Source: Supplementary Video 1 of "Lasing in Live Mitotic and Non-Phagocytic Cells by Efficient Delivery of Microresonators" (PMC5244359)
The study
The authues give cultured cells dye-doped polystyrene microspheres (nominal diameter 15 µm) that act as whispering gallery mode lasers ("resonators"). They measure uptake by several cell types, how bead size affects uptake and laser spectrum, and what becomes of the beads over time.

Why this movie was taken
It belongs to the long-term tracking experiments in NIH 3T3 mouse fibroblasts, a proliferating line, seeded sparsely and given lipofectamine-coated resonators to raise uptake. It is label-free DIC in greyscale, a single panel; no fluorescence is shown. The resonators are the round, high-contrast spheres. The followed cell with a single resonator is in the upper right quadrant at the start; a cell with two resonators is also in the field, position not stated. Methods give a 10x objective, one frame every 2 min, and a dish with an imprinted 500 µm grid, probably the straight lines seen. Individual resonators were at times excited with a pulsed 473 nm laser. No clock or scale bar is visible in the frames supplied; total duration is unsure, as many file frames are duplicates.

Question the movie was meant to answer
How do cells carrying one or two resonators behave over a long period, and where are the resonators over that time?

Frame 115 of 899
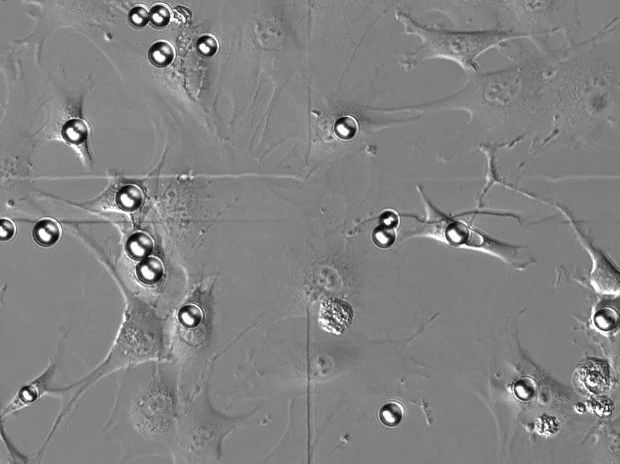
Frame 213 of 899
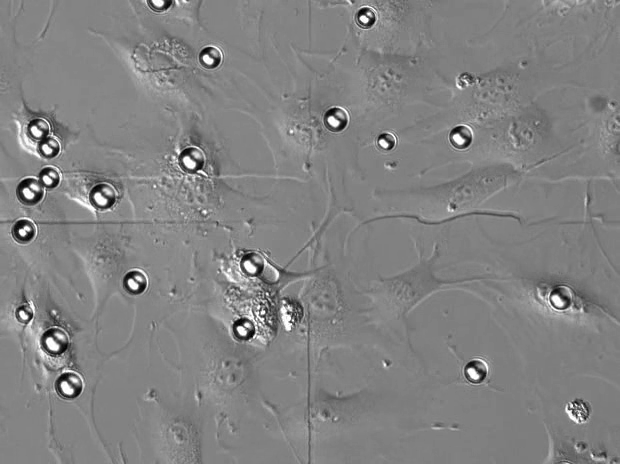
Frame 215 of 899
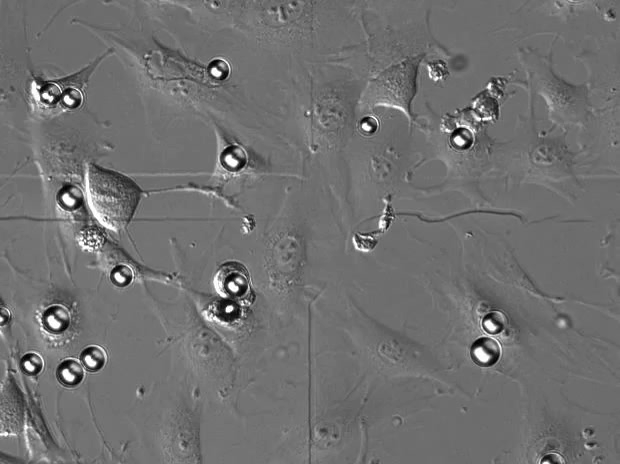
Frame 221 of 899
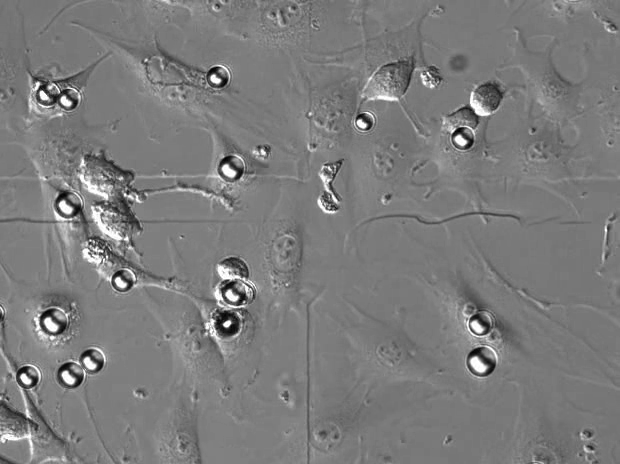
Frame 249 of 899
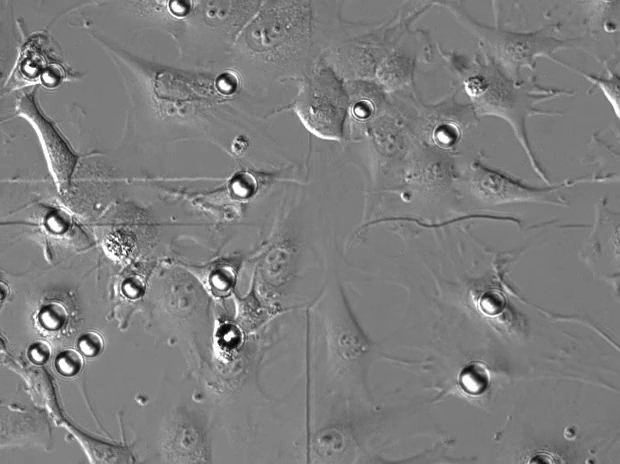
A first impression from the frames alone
Even sharing of rigid beads in the multi-bead divisions. Seen: two domes that each enclose two touching spheres cleave between them, one bead per daughter (93-97 and 553-561). Near the end a dome under several beads flattens into bodies beside two touching pairs (868-899), although no furrow is resolved there. Random placement would often put both beads on one side. Inference: two spheres this large may set the long axis of the rounded cell, and the spindle commonly aligns with the long axis, so the furrow would fall between the beads. Cargo that can steer its own equal inheritance would be more than passive dilution. With only two clear cases, chance is a live explanation.

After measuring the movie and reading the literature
Two-bead cells give each daughter one bead
In this film two of two clearly readable divisions of cells holding two large plastic beads gave one bead to each daughter, as the source paper already counts (five of six); this is too few to rule out chance, and the supposed third example is not an even split.

A cell that has swallowed two beads, each a good part of its own width, must put them somewhere when it divides. The first reader saw two such fibroblasts give one bead to each daughter, added a possible third, and proposed that the beads steer the division.

Two of the three claimed cases are real. In the first, two similar beads stay 24-27 px apart while the cell rounds, separate to 40 px between frames 93 and 95, and leave with separate cell bodies. In the second, a large and a small bead go from about 28 px to 53 px apart by frame 557, one per daughter. The cuts in the film lie elsewhere.

The third fails. The rounded cell near the lower corner encloses one large bead; the lower pair lies outside its edge. It cleaves at frames 879-885 into a body with that bead and a body without a visible one. Two other divisions beside beads could not be scored.

Whether beads steer the division cannot be tested here: no spindle or chromosome is marked. What can be measured is split. In the second division the bead axis (18 degrees), outline (8) and separation (13-18) agree. In the first, the last bead axis (20) and outline (14) miss the separation (43) by 23 and 29 degrees, and the bead pair had been turning.

Chance is not rejected. Two of two gives p = 0.25. The paper itself reports five 1:1 divisions and one 2:0 among six, p = 0.11, and its Supplementary Fig. 4 shows what appears to be our second division. Supplementary Fig. 3 has only single-bead cells. In macrophage-like cells, 3.2 um polystyrene beads were shared as chance predicts, though those beads are far smaller.

Crowding might help, but this is inference: two beads would fill 27-59% of the first cell and 17-38% of the second, depending on an unknown height, and the paper's 2:0 case shows it is not absolute.

My reading is passive sharing (about 80%). Steering stays possible at about 12%, since shape does guide 3T3 spindles. Deciding needs many unselected two-bead divisions, several bead sizes, and a labelled spindle followed before anaphase. The even sharing is real in two cells, already in the source paper, and of low interest by itself.

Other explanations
1. Beads set the long axis, hence the spindle (first reader; about 12%). For: 1 of 2 divisions (division 2) separates within about 5 degrees of its bead axis and 10 of its outline; long prometaphase axis predicts division in NIH 3T3 in general. Against: in the other, the bead axis is about 23 and the outline about 29 degrees off, and the pair turned about 30 degrees from frame 87 to 93; no spindle marker.
2. Reverse order: spindle set by adhesion or other cues, and the elongating cell moves the beads to the poles (within the passive 80%). For: the division 1 pair turns again between 93 and 95 as it splits. Against: sampling too sparse to order events; untested.
3. Independent 50:50 sorting alone (within the passive 80%): not rejected, p = 0.25 here and 0.11 for the paper's six.
4. Beads on top of the cells (about 5%). For: DIC gives projection only. Against: beads travel with daughters, and the paper reports full enclosure.
The remaining 3% is left for causes not listed.

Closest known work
Nearest: PMC5244359 (source, opened): the same cells and the same result, 5 of 6; no mechanism.
PMC2535564 (opened in passages): dividing macrophage-like cells with 3.2 um polystyrene beads matched a stochastic model (all to one daughter 10% observed, 6% expected; equal 13% against 15%; unequal 77% against 79%); Cryptococcus went to one daughter through phagosome fusion. Same question; differs in small beads, often several per cell, and macrophage lines.
PMC12193269 (opened in passages): long prometaphase axis predicts spindle orientation in HeLa and NIH 3T3; no beads in the passages read.
PMC7910454 (opened in passages): review reprinting the source's Fig. 5. PMC8046988 (opened; no match for division terms).
PMC11194556 and PMC4910015: search results only, not opened.
Left as new: only the untested idea that cell-filling beads bias their own sharing.

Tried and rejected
Hough tracking of division 1 failed and was replaced by template matching, with low-score frames dropped. Automatic cell masks leaked into neighbours, so outlines were hand traced. The third event as 2:2 was rejected. Frames 57-63 first looked like a four-bead division; the upper pair's cell divides again by frame 95, roughly 1.2 h later at about 2 min per frame (my match of Fig. 5a times to frames), so it is unlikely to be a daughter, and the event was left unscored. A single-height crowding estimate (39%) was replaced by a range because height is unknown. Pooling with the paper's six was rejected as double counting. The joint angle probability printed in a check was not used: its thresholds were chosen after seeing the data and the angles are not independent.

